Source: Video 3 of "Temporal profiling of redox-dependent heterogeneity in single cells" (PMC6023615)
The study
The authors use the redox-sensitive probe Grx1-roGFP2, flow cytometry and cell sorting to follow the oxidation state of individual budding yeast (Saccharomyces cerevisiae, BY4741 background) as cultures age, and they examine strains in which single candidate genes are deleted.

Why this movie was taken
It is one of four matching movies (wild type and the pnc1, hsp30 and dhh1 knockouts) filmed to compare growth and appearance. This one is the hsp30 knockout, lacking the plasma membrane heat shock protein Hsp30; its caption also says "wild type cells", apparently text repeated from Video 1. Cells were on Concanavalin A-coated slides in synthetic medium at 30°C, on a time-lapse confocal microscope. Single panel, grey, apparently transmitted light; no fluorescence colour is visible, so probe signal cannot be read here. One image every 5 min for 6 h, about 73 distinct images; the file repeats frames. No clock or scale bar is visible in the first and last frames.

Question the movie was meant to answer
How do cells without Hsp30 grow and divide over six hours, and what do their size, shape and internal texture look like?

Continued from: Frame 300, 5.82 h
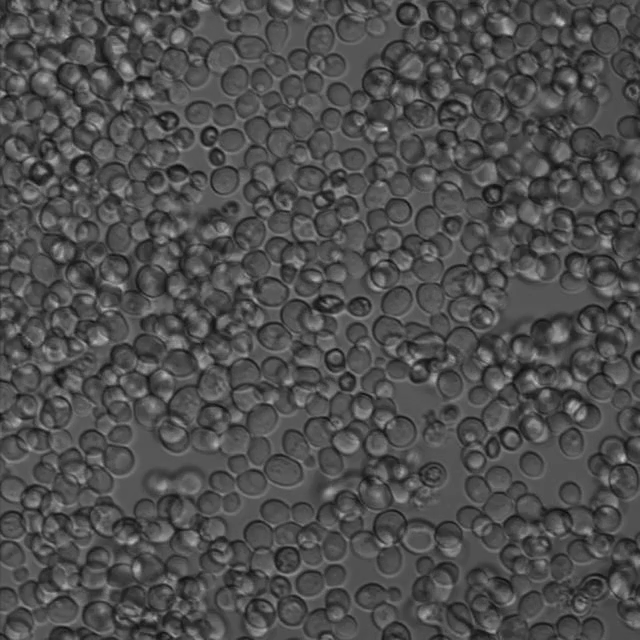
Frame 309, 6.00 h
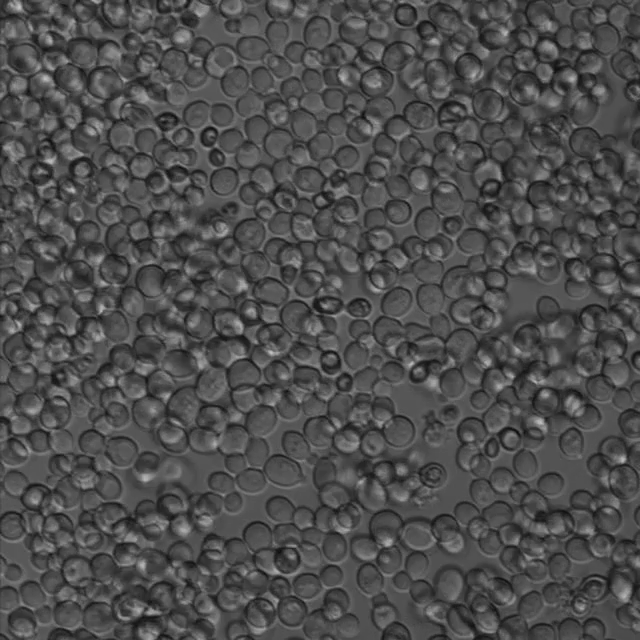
Cells lacking Hsp30 end the film as a crowded, overlapping layer of mostly round to oval, smooth, full bodies, so turgor and wall integrity hold in most of them. Over these last ten minutes they mainly shift and settle: a blurred cell below the left cluster comes partly into focus, and others enter the upper-centre and right-hand gaps. This supports weak grip on the coating, perhaps with fluid drift.

The small body beside the mother near the bottom no longer clearly adjoins her; she has probably turned or met a loose neighbour, which weakens my reading of growth there. The lower-centre clumped cell and the long-collapsed dark cells do not recover, and I see no convincing new collapse.

Over six hours, Hsp30 proved dispensable for budding, rapid bud growth and generally normal form here. Sporadic delay and death occurred, but only comparison with wild type could link either to its loss.

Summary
Budding yeast grow by directing secretion and wall synthesis to one cortical site. The bud formed there enlarges while the mother changes little, then is cut off and must usually grow before budding. Cells labelled as lacking Hsp30 did this throughout, starting as an asynchronous, sparse population (0.00 h). Specks became near-daughter-sized buds by 0.8–2.4 h, one growing past half its mother's width in about 20 min near 2.9 h, and another could be followed from a nub at 4.5 h to nearly its mother's width at 5.5 h. Some mothers apparently began another round by 2.4 h.

By 2.90 h families had multiplied and overlapped, and by 6.00 h they formed a crowded layer. Drift and detachment contributed, increasingly after 4.7 h, so local cell number does not measure division. Sporadic collapse began near 0.8 h, recurred at 2.5 h and was noted most often from 3.4 to 5.3 h: smooth cells abruptly became small, dark, clumped or crumpled without recovering, fitting membrane failure. Most others stayed full, so turgor and walls held.

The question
The movie answers this partly. It clearly shows that these cells bud, enlarge buds quickly and multiply (0.00, 2.90 and 4.32 h). Most remain round to oval, with finely textured interiors, through 6.00 h; a minority are granular, collapsed or delayed. In the first two hours the area covered by cells rose about 1.4–1.6-fold, against about 1.3-fold in the matching wild-type movie, 1.3–1.6-fold in pnc1 and under 1.1-fold in dhh1. There is thus no sign of slower early growth without Hsp30, but each strain is one field, at different starting density, and cells drift in. Septation is mostly inferred, and overlap prevents a reliable doubling time. Absolute size cannot be given without a scale bar. Death was not compared between strains. The "wild type" caption also leaves strain identity dependent on the video label, and redox state is not visible.

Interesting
1. Touching cells repeatedly collapsed together within one or two images (0.75–0.82, 2.50–2.57, 3.53–3.58, 3.94–3.99, 4.08–4.17, 4.32–4.42 and 4.91–5.00 h), often a large cell with a smaller one; a collapse at 5.24 h had no obvious partner. Cytoplasm shared before septation could explain this, but so could local stress. I am confident of the paired collapse, unsure of the cause. Propidium iodide with a septin or membrane marker would test it; lower light doses would test phototoxicity, since cumulative excitation light slows yeast growth in other work (PMC7718758).

2. The upper-centre cell showed no clear bud all film while others divided, yet her diameter grew by roughly a tenth in four hours. Slow growth before Start fits better than complete quiescence; senescence is possible. The delay is convincing; its cause is unknown. Whi5 localisation, bud-scar staining and recovery by micromanipulation would distinguish these.

3. Granularity predicted fate poorly: one granular cell budded early and repeatedly, the upper-right pair stayed inactive until its larger cell shrank near 3.7 h, and a finely textured cell became clumped at 5.24 h. Texture may mix vacuole state, age and damage. Confidence is moderate, from few cells. Vacuole and viability dyes, plus Grx1-roGFP2 imaging of tracked cells, could separate them.

